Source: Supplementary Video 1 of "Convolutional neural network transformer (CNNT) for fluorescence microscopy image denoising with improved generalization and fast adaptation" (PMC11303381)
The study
The authors pre-train a denoising network (CNNT) on paired noisy and clean image volumes from one type of microscope, fine-tune it on a few image pairs from other microscopes and samples, and compare its output with reference images and other methods.

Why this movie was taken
It is the widefield test. Live mouse cells carrying non-muscle myosin 2A-GFP (shown in grey; brighter means more GFP signal) were imaged with a 100x/1.4 NA oil lens. Columns 1 and 3 show mouse embryonic fibroblasts (MEF); column 2 shows primary mouse T cells. Rows: top, 'Raw', noisy input (25 ms exposure); middle, 'CNNT', output of the network fine-tuned on 10 image volume pairs; bottom, 'Ground Truth', reference images (100 ms exposure, 20-fold higher light power). No drug or other treatment is described. Scale bar 20 µm. No clock is printed and the frame interval is not stated; the frames are probably time points, but the legend says only 'image volumes'.

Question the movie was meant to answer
How does the network's output compare with the noisy input and with the reference, across the field of view and in both cell types?

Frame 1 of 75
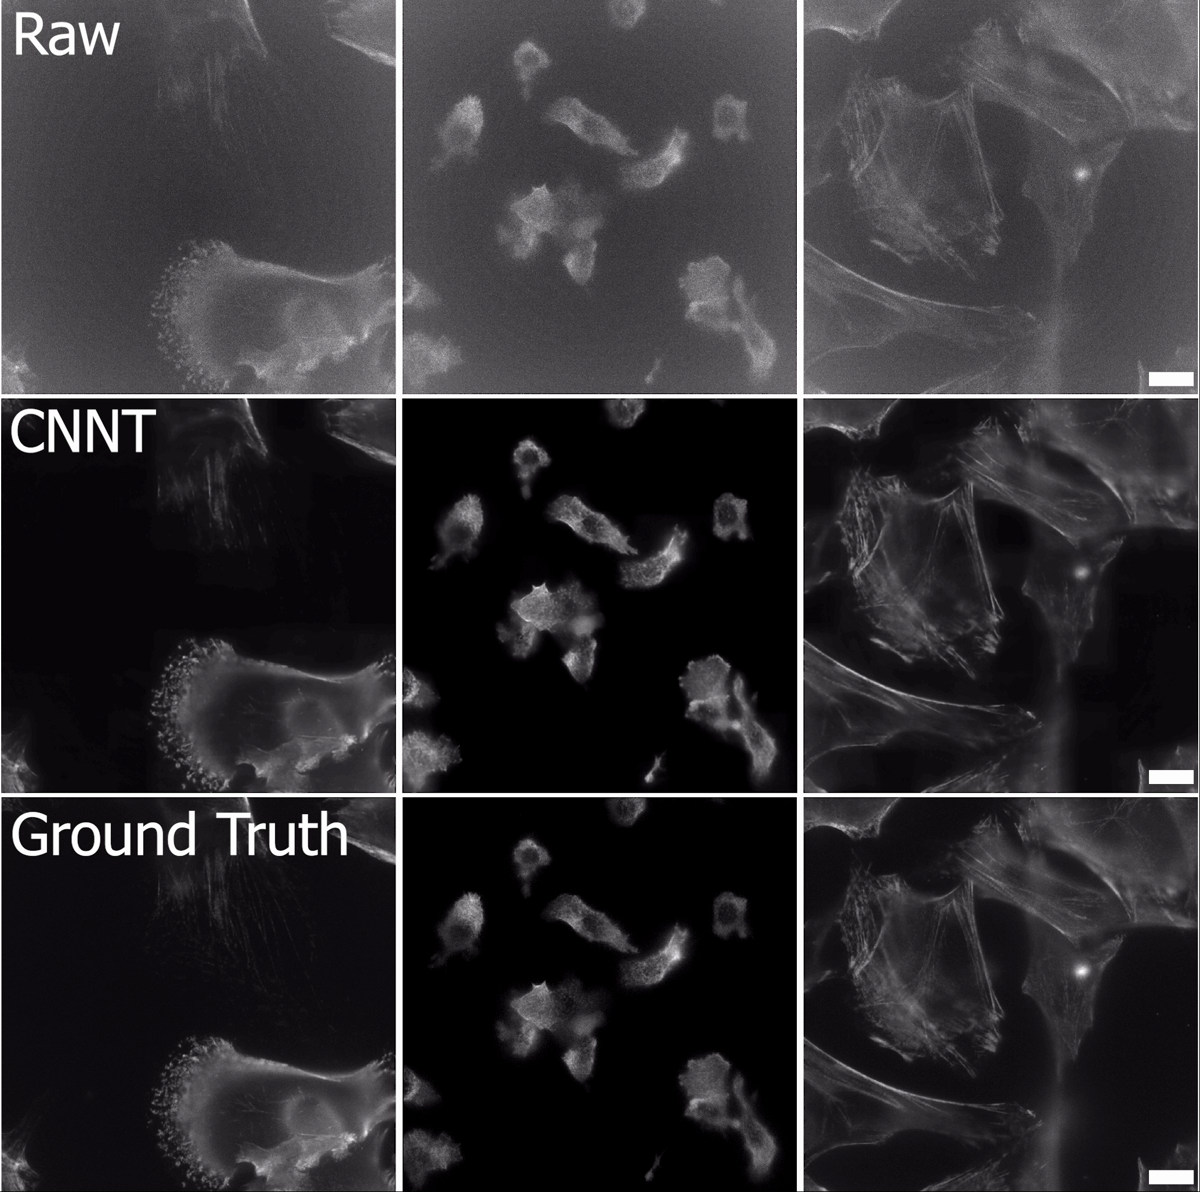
Non-muscle myosin 2A is the main contractile motor in these cells. Its molecules assemble into short bipolar filaments that pull on actin, tensing stress fibres in fibroblasts and, in T cells, the cortex beneath the membrane, where contraction helps shape the cell and drive its rear forward. The GFP tag reports where myosin gathers, not directly how much force it makes.

The fibroblasts are spread and appear to be under tension. Myosin lines long, straight bundles and the smooth, inward-curving edges between anchored corners, as expected of actomyosin cables strung between adhesions. One fan-shaped cell also carries a fringe of short streaks and spots along its broad margin, probably myosin near adhesion sites. The T cells lack such cables: they are smaller, with grainy myosin around a dim nucleus, and several are elongated with myosin enriched at one end or edge. That suggests polarity, but one frame cannot show direction of travel.

The experiment asks whether this organisation survives low-light imaging. The network recovers the bundles and T-cell outlines, but in the upper fibroblast of the first field the reference shows fine fibres extending farther than the network restores, so missing faint fibres there need not mean missing myosin.

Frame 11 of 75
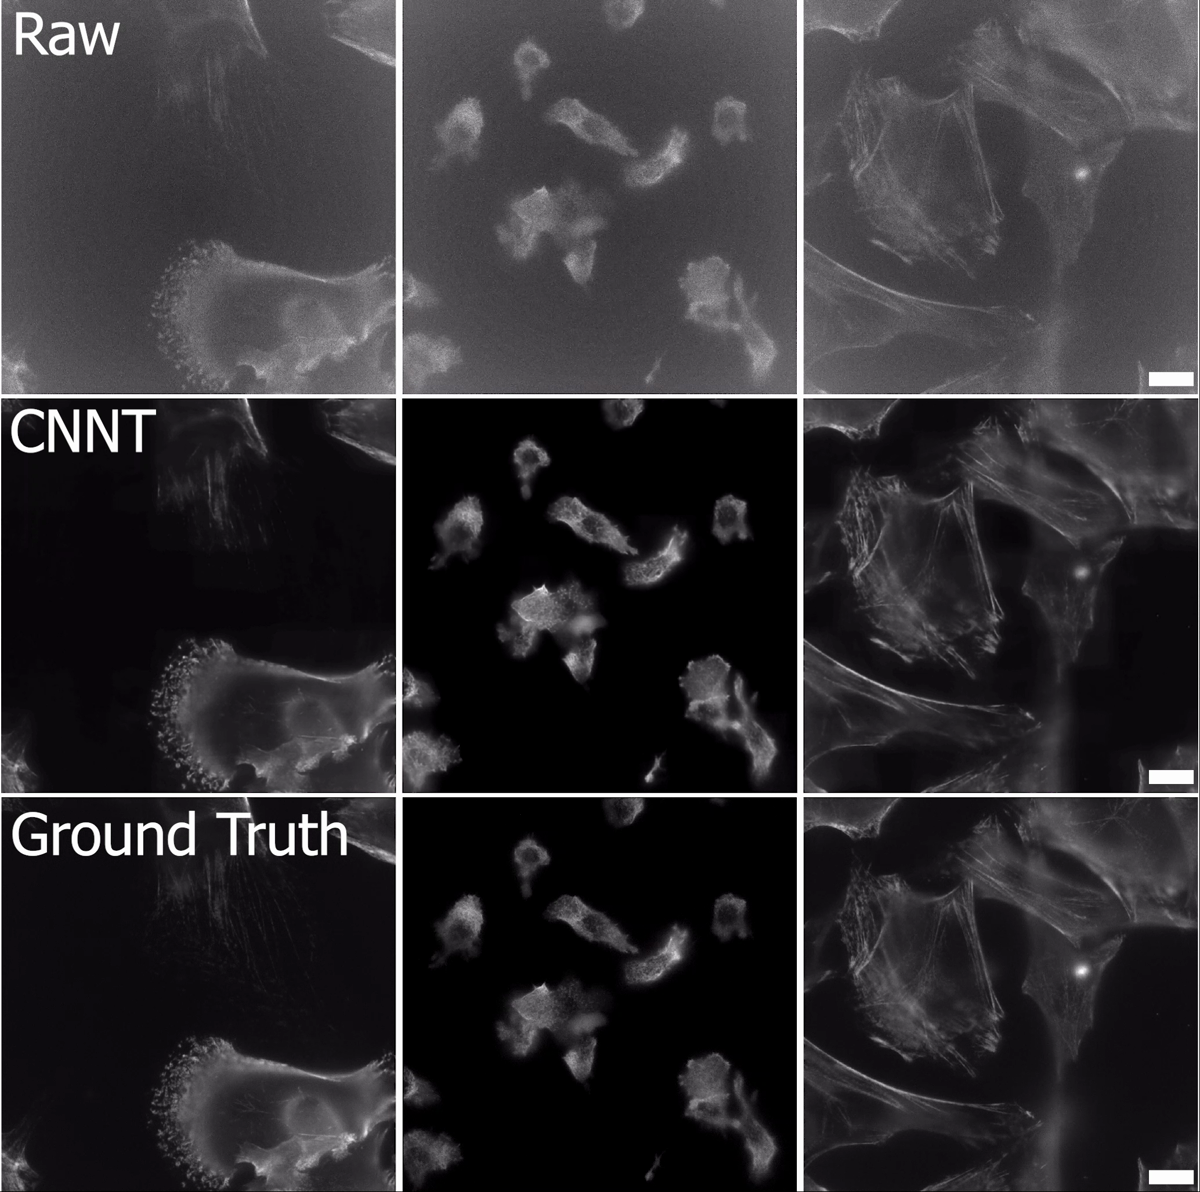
The T cells have begun to shift their edges by a micrometre or so, while the fibroblasts hold still. The curved T cell draws in its dim, broad end by about 1 µm and keeps its brightest myosin at the opposite end. A T cell at the field's upper edge moves both of its sides the same way by 1–2 µm, and its myosin brightens on the trailing side, where contraction would help pull a cell rear forward. The elongated T cell barely changes. Adherent T cells elsewhere crawl at roughly 5–14 µm a minute (PMC3428288, PMC10562802), so either these cells are slow or little real time has passed.

Within the T-cell clump, the diffuse patch spreads outward and the region beside it dims, as if a rounded, out-of-focus cell is shifting to expose a nucleus-like zone. The fibres and neighbouring cells stay as sharp as before, so this is a local change and not a step through depth.

The fibroblasts keep the same bundles, curved edges and marginal streaks, consistent with cables under steady tension, although myosin molecules could still be exchanging within an unchanged bundle.

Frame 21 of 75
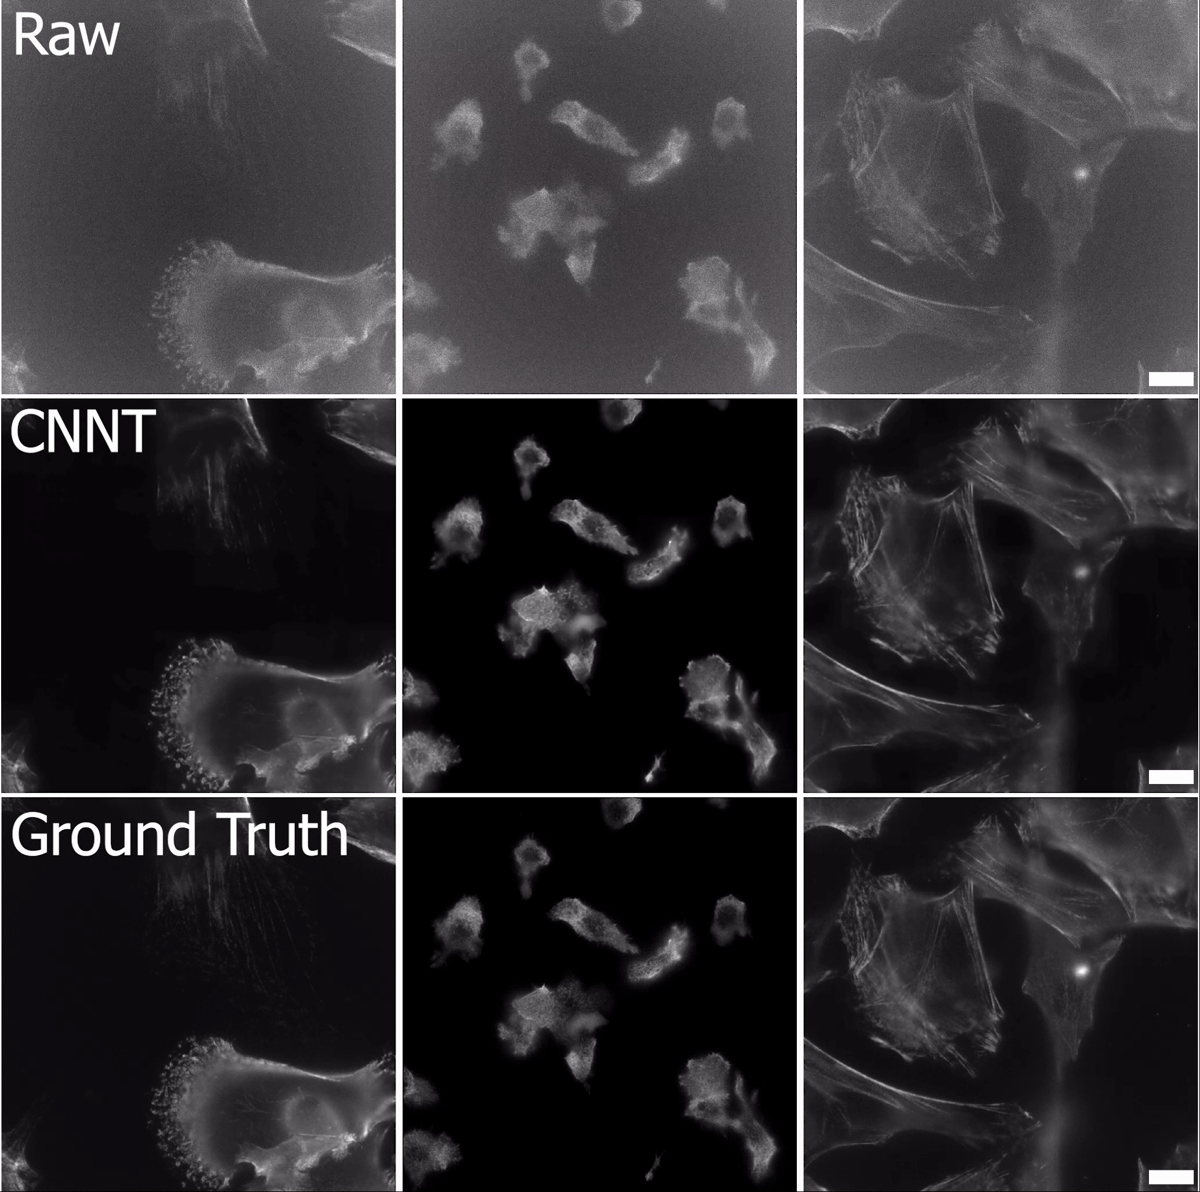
The T cells are now slowly reshaping while the fibroblasts hold still, a difference that fits their myosin architecture. The elongated T cell draws in its broad end by about 1.4 µm, and the curved T cell's dim end retreats by about 1 µm. The oval T cell, on the far side of the curved one, does something different: its dim lower margin advances by about 2 µm while its brighter upper margin gives a little ground. Protrusion opposite the myosin-rich side is what an early crawling step would look like. These changes appear in the network output and the reference, so they are unlikely to be invented by denoising. Cortical contraction probably drives the retreating edges, though local loss of adhesion could do the same.

The ragged T cell to the left spreads slightly: its bright upper end draws in and dims while its side bulges outward, so its myosin is becoming less polarised. The curved T cell also loses some of its bright myosin rim. Filament disassembly could explain both, but some neighbours dim slightly too, so bleaching cannot be excluded.

The fibroblast cables and anchored corners stay put, as expected of cells tethered by stable adhesions.

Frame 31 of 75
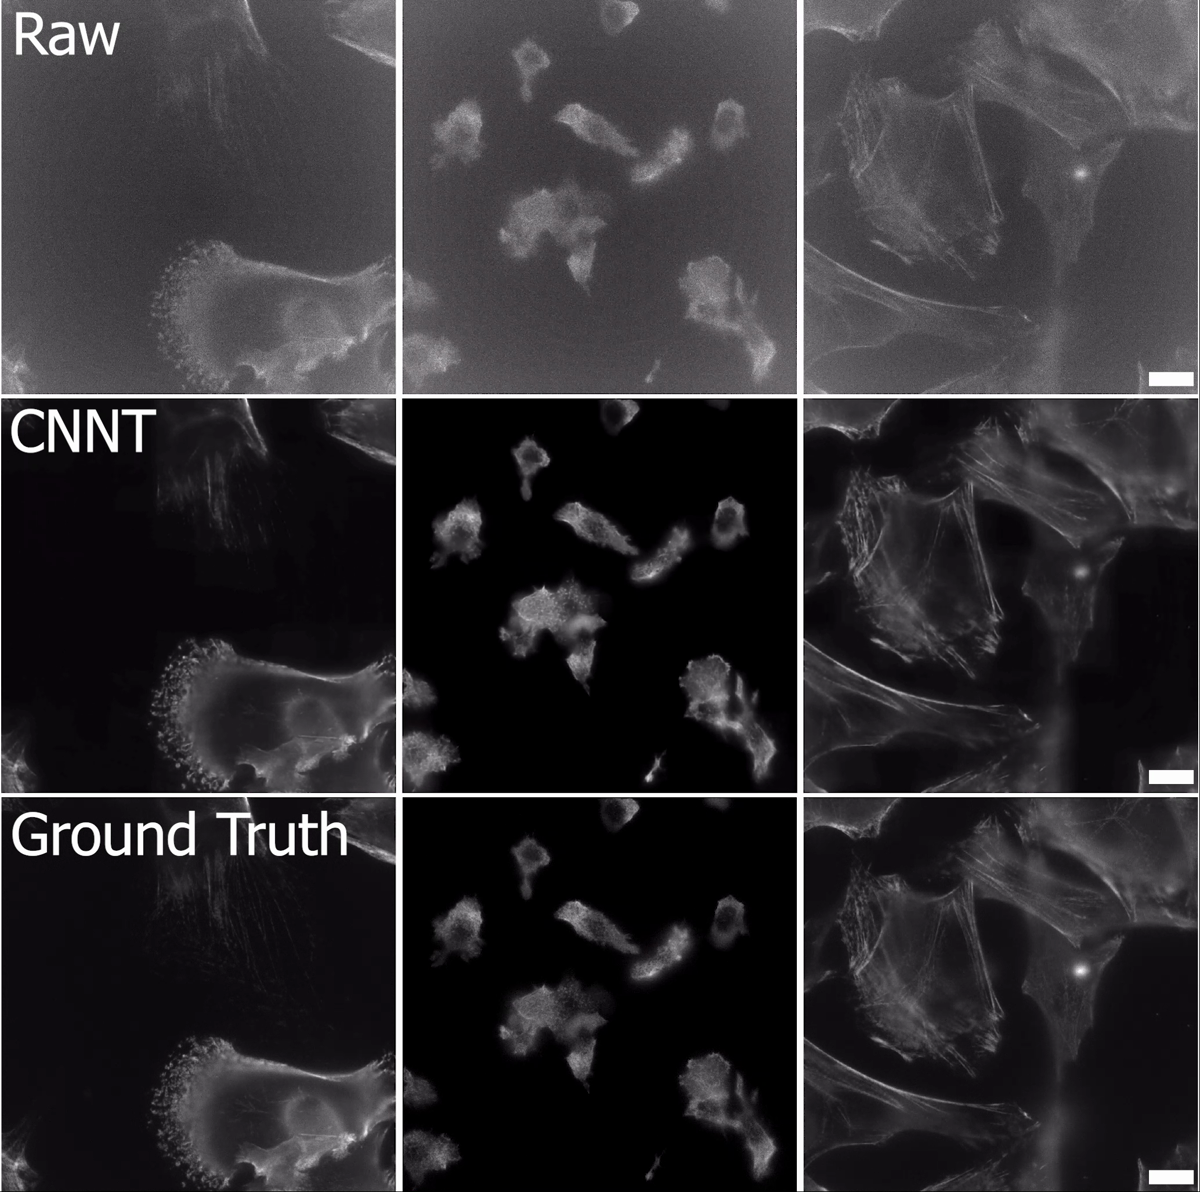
The curved T cell reverses the polarity of its myosin. Its brightest signal was at the far end; now it lies along the end facing the elongated cell's tip, while the old rim breaks into scattered spots and dims. The newly enriched end is the one that has been retreating, by about another 1 µm, so a margin that looked like a broad front is turning into a contracting rear. Filaments disassembling at one end and assembling at the other would do this, as would cortical flow between them.

The elongated T cell keeps shortening from its broad end, by about another 2 µm, while its narrow tip stays put, so this still looks like one-sided contraction against an attached tip. The oval T cell, by contrast, advances its dim lower margin by nearly 2 µm with myosin bright on the opposite side, which favours crawling.

At the top of the T-cell clump, a myosin-rich point on the margin fades and flattens while the cell body beneath it hardly dims. Bleaching alone would not produce such a local loss; a withdrawing protrusion, filament disassembly or lifting out of focus would.

The fibroblast cables and marginal streaks remain in place.

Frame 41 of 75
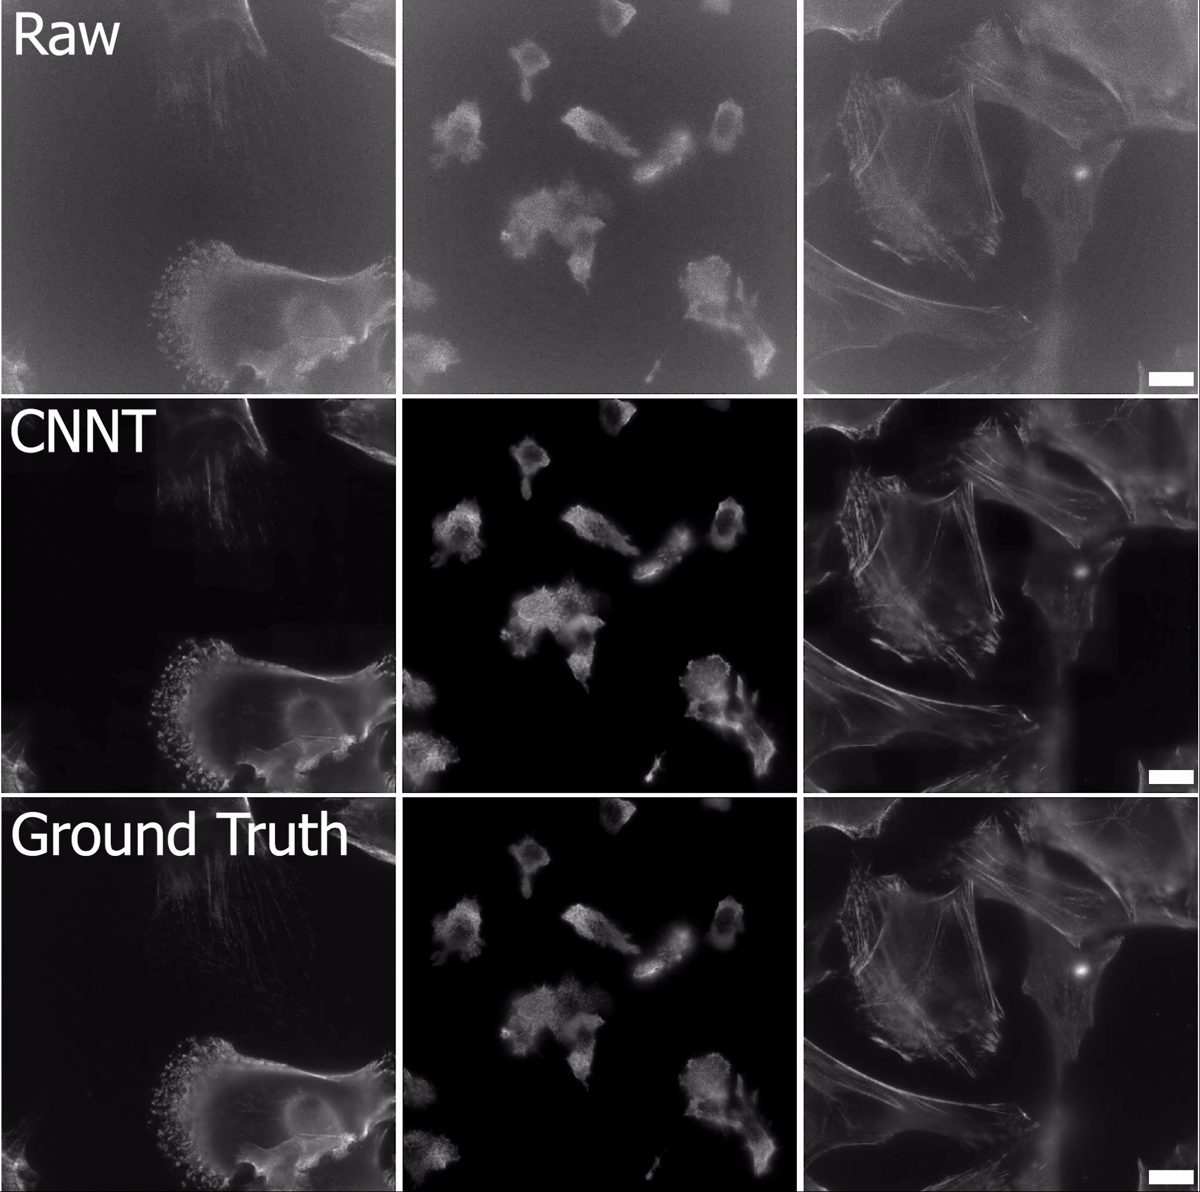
The oval T cell now looks like a crawling cell. Its dim lower margin advances by about another micrometre, its myosin-rich upper margin follows, and its spread area hardly changes, so the whole cell is moving and not merely contracting. In T cells migrating on ICAM-1, myosin 2A is likewise enriched toward the rear (PMC4136924).

The elongated T cell differs. Its broad end draws in by roughly another 2–3 µm while the narrow tip stays nearly in place, and that end is rich in myosin 2A. The cell's total signal falls by only a few percent as its area shrinks, so the gain there probably reflects myosin being packed or swept into a smaller area, with little need for new protein. Some adhesions are probably releasing. No front advances. The curved T cell's new myosin-rich end also retreats by about 1 µm, and its far end blurs, perhaps rounding up off the glass. The lower cell of the pair beyond the clump begins to draw in its free tip by more than 1 µm.

Within the clump, myosin becomes more conspicuous as a small spot on the outer edge of one lobe, possibly a local cortical contraction.

The fibroblast bundles and marginal streaks hold their positions, consistent with tension balanced by stable anchorage.

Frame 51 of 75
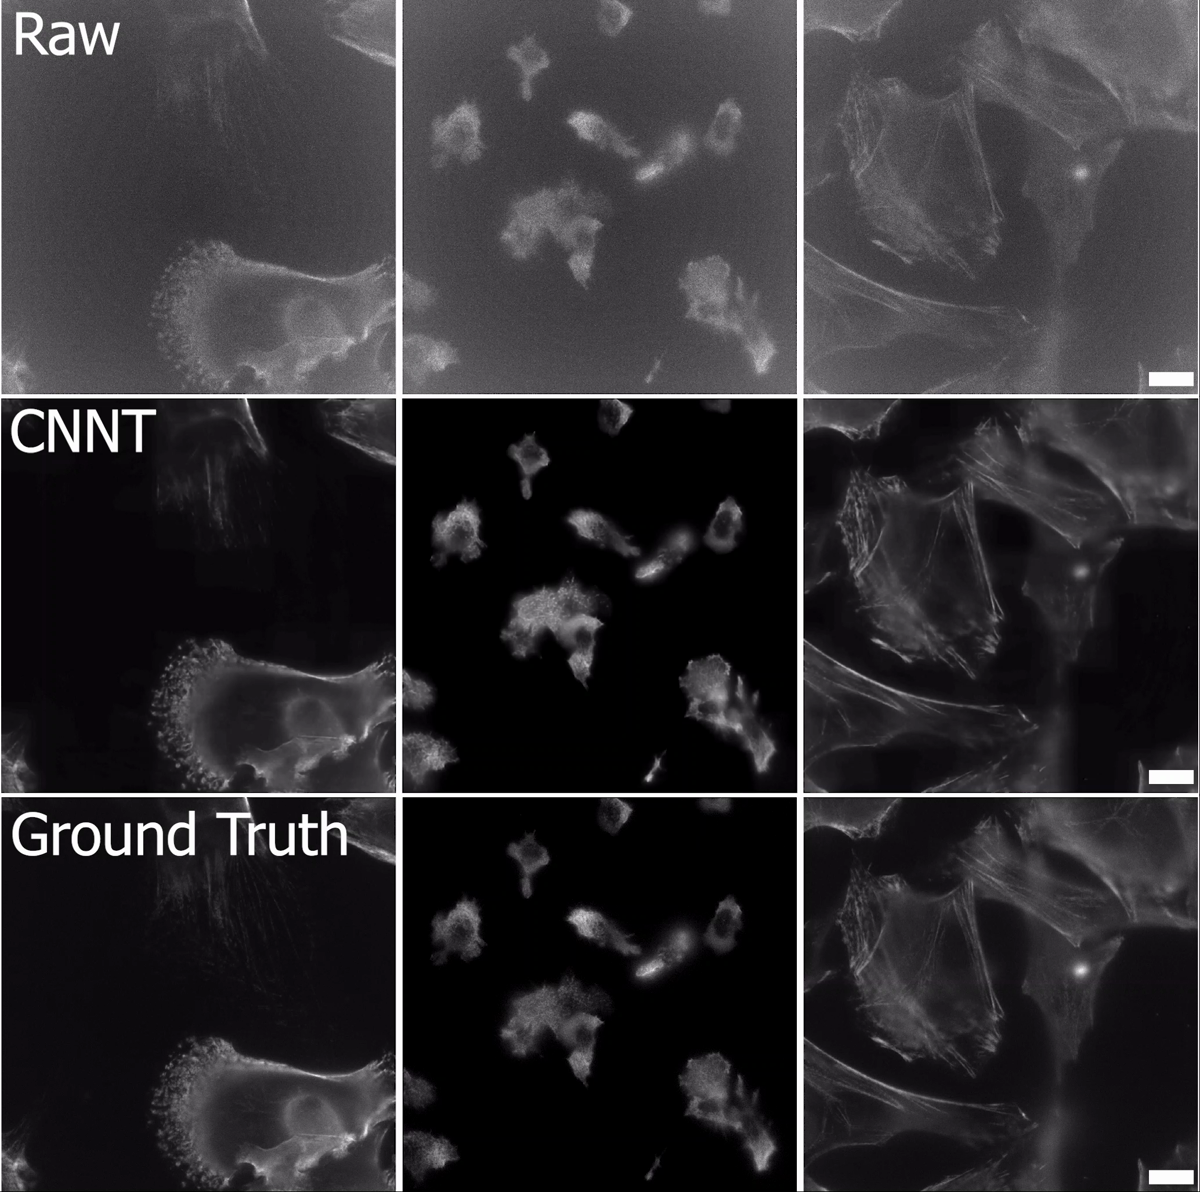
The elongated T cell now concentrates myosin 2A in its shrinking broad end. That end draws in by another 2–3 µm or so while the narrow tip holds, and its signal rises relative to the tip in the raw input, network output and reference. In the reference the cell's total signal falls by a few percent while this end brightens, so myosin is being redistributed: filaments assembling locally or being swept rearward by cortical flow, with thickening of the end also possible. This strengthens the rear-retraction reading, though this cell has advanced no front.

Two others follow the same course. The curved T cell keeps a bright patch at its retreating end while its far half dims and blurs, perhaps lifting off the glass. The lower cell of the pair draws in its free tip by nearly 2 µm as myosin gathers there. Meanwhile the oval T cell keeps moving, its dim margins advancing by 1–2 µm.

In the clump, the marginal spot noted earlier fades, more clearly in the reference than in the network output, as a brief local contraction would, while the upper edge becomes more ragged, perhaps with small protrusions.

The fibroblast cables and marginal streaks keep their positions and almost all of their signal, with no sign of disassembly.

